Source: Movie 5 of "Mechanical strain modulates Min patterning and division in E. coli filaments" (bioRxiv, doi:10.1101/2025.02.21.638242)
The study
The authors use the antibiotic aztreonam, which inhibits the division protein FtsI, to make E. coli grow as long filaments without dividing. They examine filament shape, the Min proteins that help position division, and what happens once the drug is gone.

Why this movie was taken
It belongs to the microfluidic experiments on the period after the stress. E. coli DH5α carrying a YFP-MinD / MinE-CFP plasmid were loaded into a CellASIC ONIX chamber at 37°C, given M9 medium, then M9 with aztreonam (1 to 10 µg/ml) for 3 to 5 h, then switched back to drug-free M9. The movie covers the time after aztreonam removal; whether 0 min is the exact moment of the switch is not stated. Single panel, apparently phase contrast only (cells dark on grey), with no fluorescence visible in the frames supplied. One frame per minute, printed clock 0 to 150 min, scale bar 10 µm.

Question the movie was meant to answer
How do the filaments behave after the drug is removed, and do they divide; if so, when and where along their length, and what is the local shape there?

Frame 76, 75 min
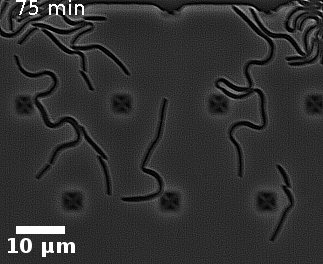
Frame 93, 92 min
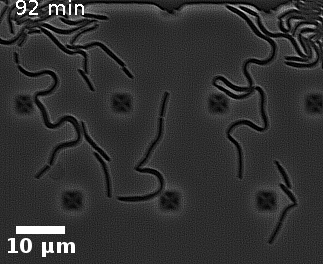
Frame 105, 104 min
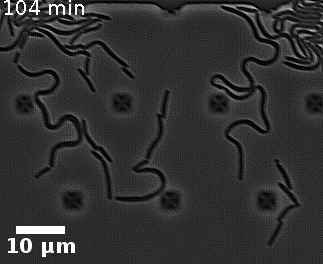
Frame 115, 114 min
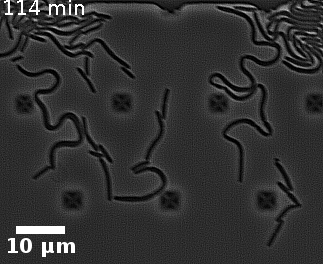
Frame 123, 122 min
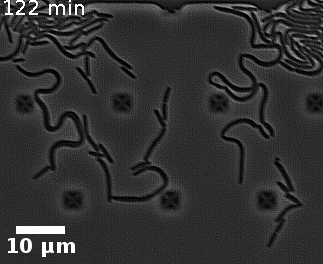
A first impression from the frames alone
One filament keeps elongating with a division-silent interior while both of its ends have divided. Seen: the winding filament releases a tip at its lower end (from about 67 min) and a 2-3 µm piece at its upper end (about 84-92 min). Its body then grows from about 38 to 54 µm (92-150 min) with deepening waves and no resolved interior cut, while neighbours reach 2-4 µm. Active FtsI must therefore have been available at its ends. Inference: division capacity may be captured at end sites, interior nucleoids may be unsegregated, MinC/MinD may be in excess from variable plasmid copy number, or interior septa may be complete but invisible because drag keeps poles aligned. The contrast between ends and interior within one cytoplasm argues against a simple shortage of drug-free FtsI.

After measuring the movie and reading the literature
Long bacterium divides at its ends first
After the drug is removed, one of five isolated long bacteria pinches off a short cell at each end and shows no cut in between for about 50 minutes, but in the last minutes of the movie a pinch starts to form halfway along it, at a tight bend.

The tests that would settle the mechanism, membrane dye, FRAP, FtsZ, MinD or DNA imaging, cannot be run on this phase-contrast movie, and no other movie of the paper shows drug removal.

Aztreonam blocks the septum enzyme FtsI, so E. coli grows as an undivided filament, and removal lets division resume. The first reader saw one winding filament shed a cell at each end while its long body kept growing, and proposed that ends might capture division capacity.

The first half holds, for one filament. The pale gap at the lower septum rises from about 1-3 to 30 grey levels between frames 46 and 76, and at the upper from about 1-6 to 39 between frames 60 and 93. The body then grows from 39.0 to 53.7 µm at 0.0059 per min, against 0.0054 before division. But both ends cut before any interior cut in only 1 of the 5 isolated filaments; the left short one cut at mid-length and the right long one inside, its lower tip staying whole.

The second half, an interior silent to the end, is not confirmed. From about frames 136-142 a pinch deepens halfway along the body, at a bend of 0.9 per µm. Because a bend alone can look like a gap, I scored every tight bend: at frame 151 the notch gives 15.7 and the five others -0.9 to 9.2. The two tip septa showed such values 6-12 min before they reached 30-35. Against this reading, the notch is only half as strong as a finished septum, barely exceeded other bends at frame 142, and does not separate before the movie ends.

Long uncut stretches are also seen in the other two long filaments. Staggered readiness of sites is therefore sufficient, but its cause is untested. Hidden septa remain possible: the two sides of the notch lengthen at 0.0072 and 0.0035 per min, over only 16 frames.

The source paper reports that division favours bends above 0.5 per µm, where this pinch falls. Its Fig. 5A shows long stretches later becoming short cells, and Fig. 5B marks interior first divisions. Order from the ends was not found in the passages read. The nearest paper opened, PMC9233674, already describes filaments pinching off rods towards one end, with delays from minutes to over two hours. What is left is one more example, plus an incidental bubble of about 3 µm at the lower cut with no tested link to the delay.

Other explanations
1. Ends capture division capacity. Seen for: both ends cut first in 1 of 5 filaments. Seen against: the interior then starts to constrict; in the right long filament the interior cuts while the lower tip never does. The upper tip of that filament lies on the wall by the crowd and is less certain. Needs FtsZ imaging; not possible here. 0.05.
2. Interior septa complete but hidden by aligned poles. For: phase contrast cannot exclude it; from frame 136 the lower side lengthens at 0.0072/min and the upper at 0.0035/min, as separate compartments could, but over 16 frames, with tracing error and pillar contact. Against: both tip septa showed as pale gaps before bending apart. Needs FRAP or membrane dye; not possible here. 0.15.
3. Excess Min proteins or unsegregated DNA inside. No fluorescence in Movie 5; untested. 0.1 as a contributor.
4. Local injury: a thin-walled bubble swells beside the lower cut from frames 80-84 to about 3 µm by 95-105 (dark pixels 0 at frame 78, 122 at 94, controls 0). Against: body growth afterwards is not slowed (0.0059/min). 0.05.
5. Simple shortage of FtsI activity: cannot tell. Sites may differ in readiness without capture, so the contrast of ends and interior does not exclude it.

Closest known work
Nearest: PMC9233674 (opened, passages). Uropathogenic E. coli filaments often divide first towards one end, pinching off rods; about 75% of first divisions (FtsZ-labelled filaments) are away from midcell, mostly towards the poles; time to first division varies from minutes to over 2 h; FtsZ rings do not always lead to division. Same: ends first while the mother filament stays long. Differs: infection filaments, no aztreonam, no bend analysis, no Min plasmid. Left as new: only one aztreonam example with its timings, and an unexplained bubble.
PMC5061873 (opened, passages): FtsZ-deprived filaments reactivate the vast majority of potential sites. Same: quiet sites are not lost. Differs: FtsZ depletion, bulk counts.
PMC6884588 (opened, passages): cephalexin filaments used to enrich persisters; nothing on the order of division in the passages read.
Wehrens et al., source of the protocol: not found by searching, not read.

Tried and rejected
Paling of the body (5.1 to 12.4) as loss of contents: neighbours pale too (central 7.4 to 13.0, right 4.7 to 9.9). Growth pause at frames 82-94: trace start moved from tip to body. Pale pillar bend as a second cut: simple measure 21 at frame 93 falling to 12, tolerant measure 4.0 to 9.2 in frames 110-151, no visible cut; a slow septum there is not excluded. Wider lower half (0.71 to 0.87 µm): follows bends and contacts. Failed traces, not used: right filament at frame 145; central upper arm at frame 90 and right short filament at frame 60, so those cut positions are by eye. Lower-tip length after frame 115 includes contact with the body.

